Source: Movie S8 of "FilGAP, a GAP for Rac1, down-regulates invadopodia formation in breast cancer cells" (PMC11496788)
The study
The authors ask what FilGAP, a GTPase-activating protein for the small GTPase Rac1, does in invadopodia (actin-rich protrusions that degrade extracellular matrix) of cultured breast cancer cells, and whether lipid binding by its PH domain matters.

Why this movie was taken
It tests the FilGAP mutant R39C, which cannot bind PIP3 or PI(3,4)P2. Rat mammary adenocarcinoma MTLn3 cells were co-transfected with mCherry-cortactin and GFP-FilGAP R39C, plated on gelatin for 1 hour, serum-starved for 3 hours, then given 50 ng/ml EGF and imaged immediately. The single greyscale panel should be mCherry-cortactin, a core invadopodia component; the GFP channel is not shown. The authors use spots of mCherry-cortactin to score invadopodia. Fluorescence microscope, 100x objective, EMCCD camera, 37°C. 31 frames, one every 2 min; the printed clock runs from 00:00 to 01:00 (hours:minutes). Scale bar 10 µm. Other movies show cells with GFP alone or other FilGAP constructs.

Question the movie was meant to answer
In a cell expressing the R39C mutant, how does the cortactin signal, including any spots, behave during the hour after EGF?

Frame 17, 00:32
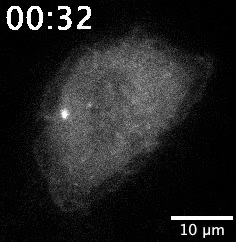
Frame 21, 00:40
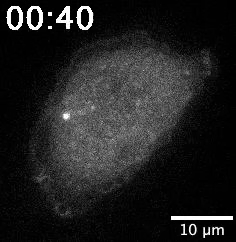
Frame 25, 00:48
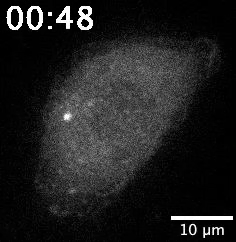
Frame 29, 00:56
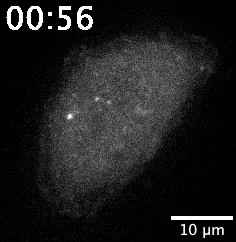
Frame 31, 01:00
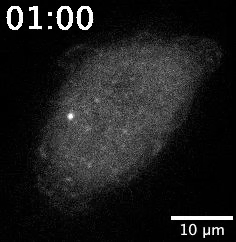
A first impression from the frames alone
The weak neighbour drifts steadily for about 16 minutes, then stops. Seen: from 00:34 to 00:50 the weak signal moves almost every frame in the same sense, about 2 µm toward the upper margin. Its bearing from the main core swings from nearly level to roughly 30 degrees, while its distance stays about 4-5 µm. From 00:50 it holds its place to 01:00. The largest step, 00:48 to 00:50, is about 1 µm, so continuity is least certain there. The notes describe it as moving out and back or reforming at nearby sites, but that rests mainly on the distance and on the 00:32 position, which may be another spot. Known: motor-driven vesicles usually move far faster than about 0.1-0.15 µm per minute and reverse often. Inference: a single weak actin assembly may be carried by cortical flow or by a turning or moving nucleus, then become fixed. That would be a moving precursor that docks, not a set of failed sites.

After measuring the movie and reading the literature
A faint cortactin spot creeps, then jumps
In one of one cell filmed with the R39C mutant, a faint cortactin spot creeps about 1.4 micrometres in 14 minutes, then a spot is seen about 1.3 micrometres away one frame later and stays there; whether it is one spot or two cannot be told.

What is untested comes first. This is one faint spot in one cell, in one channel, every 2 min. There is no F-actin, Tks5, matrix or nuclear signal, and the dim region could not be tracked. Identity, cause of movement and docking are therefore open.

The spot itself is real: it is detected in 15 of 15 frames from 17 to 31 at 5-11 robust SD, and no negative peak is as deep. From 00:34 to 00:48 it creeps 1.36 µm toward the top of the image, with 6 of 7 steps in that sense. Speed is 0.090 µm/min in the image and 0.104 µm/min relative to the main core. Whole-image registration goes the other way over those frames. From 00:50 to 01:00 no net movement is found (0.019 µm/min, p = 0.65, six frames).

The single continuous path is not confirmed. Between 00:48 and 00:50 the position changes by 1.26 µm, about twice the largest other step; relative to the core it is 0.96 against 0.65 µm. Old-site signal falls as new-site signal rises. Drift plus jump plus fixed site fits best in both frames of reference, though the break frame was chosen after looking. About 40% of the reader's 2 µm rise lies in this one step. Against a clean handover, the image itself shifts in the same sense at that step, leaving about 0.9 µm, and a fast slip of one spot would fit equally well. Frame 17, which the reader set aside, differs from frame 18 by a similar 1.19 µm, and frame 29 shows a second neighbour.

I favour two brief assemblies in succession (about 50%) over one that slips and docks (30%) or a vesicle (20%).

Slow displacement is not peculiar to this cell. Of 13 spots remeasured in S1, S4, S6 and S7, all moved at 0.02-0.28 µm/min, but only 3 of 13 (two in S4, one in S1) were as fast as 0.090 µm/min. S5 gave no long track. These values include cell movement, so they do not show a shared cause. Nothing ties the event to R39C.

The paper counts new spots and shows this cell only for 0-10 min. The nearest opened paper describes both lateral movement of invadopodia and loss with re-formation elsewhere, in nasopharyngeal carcinoma. What is left as new is a single sequence. Imaging at 5-10 s with Tks5 and a nuclear dye would decide.

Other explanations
1) One assembly that creeps, slips and then docks (first reader): about 30%. For: one visible spot in nearly every frame, same general direction. Against: a steady drift-then-stop fits worse (BIC -53.7 versus -81.8 image, -60.7 versus -74.1 relative to core). Docking has no marker.
2) Cortactin-bearing endosome or a spot on the nuclear or dorsal side: about 20%. For: faint, near the dim region, can move 1 µm in 2 min. Against: persistent creep for 14 min. One channel cannot separate it.
3) Stage or whole-cell drift alone: rejected for the creep. Relative to the core 0.104 µm/min remains, and registration shows up to 4 px downward in 18-25, opposite to the spot. It does contribute to the 25-26 step.
4) Noise: rejected.
5) Carried by a moving or turning nucleus: cannot be tested. The dim region is mottled and its minimum jumps between places.

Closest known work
Nearest: PMC10108171 (opened at passages): nasopharyngeal carcinoma invadopodia move laterally after LMP1 plus TNF-alpha; with a single stimulus they 'remained stationary and dissipated locally to reform in another location'. Same: lateral movement, and local loss with re-formation. Differs: cell type, stimulus, many invadopodia, gelatin digestion shown. Left as new: only this sequence of creep, break and arrest in one faint spot of one MTLn3 cell.
PMC5099927 (opened at passages): MTLn3 after EGF; precursors form within seconds and Tks5 arrives about 20 s later to begin stabilization. No lateral tracking in the passages seen. A 16-min drift before docking would be unlike that timing.
PMC4377574 (opened at passages): invadopodia contact and indent the nucleus; different observation.
PMC4103095 (opened at passages): automated tracking and lifetimes of LifeAct puncta; no creep-and-stop in the passages seen.
PMC5388532 (opened at passages): mean invadopodia lifetime 16.7 min in wild-type fibroblasts.
PMC2171731 and PMC3933219 were not available, so earlier MTLn3 motility work is untested.

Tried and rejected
Noise: no negative peak above 5 SD. Stage or cell drift as full cause of the creep: remains after core subtraction, registration is opposite. Two or three fixed sites, and drift-then-stop: worse than drift plus jump in both frames of reference, with the break frame chosen post hoc. R39C-specific: slow displacement also in S1, S4, S6, S7, uncorrected for cell movement. Nucleus tracking: failed in the main movie and in S1 and S4 (area 0 in the printed rows), so nothing is concluded. Bleaching: cell mean falls from about 76 to 63 over frames 16-31; cannot make a spot change place.

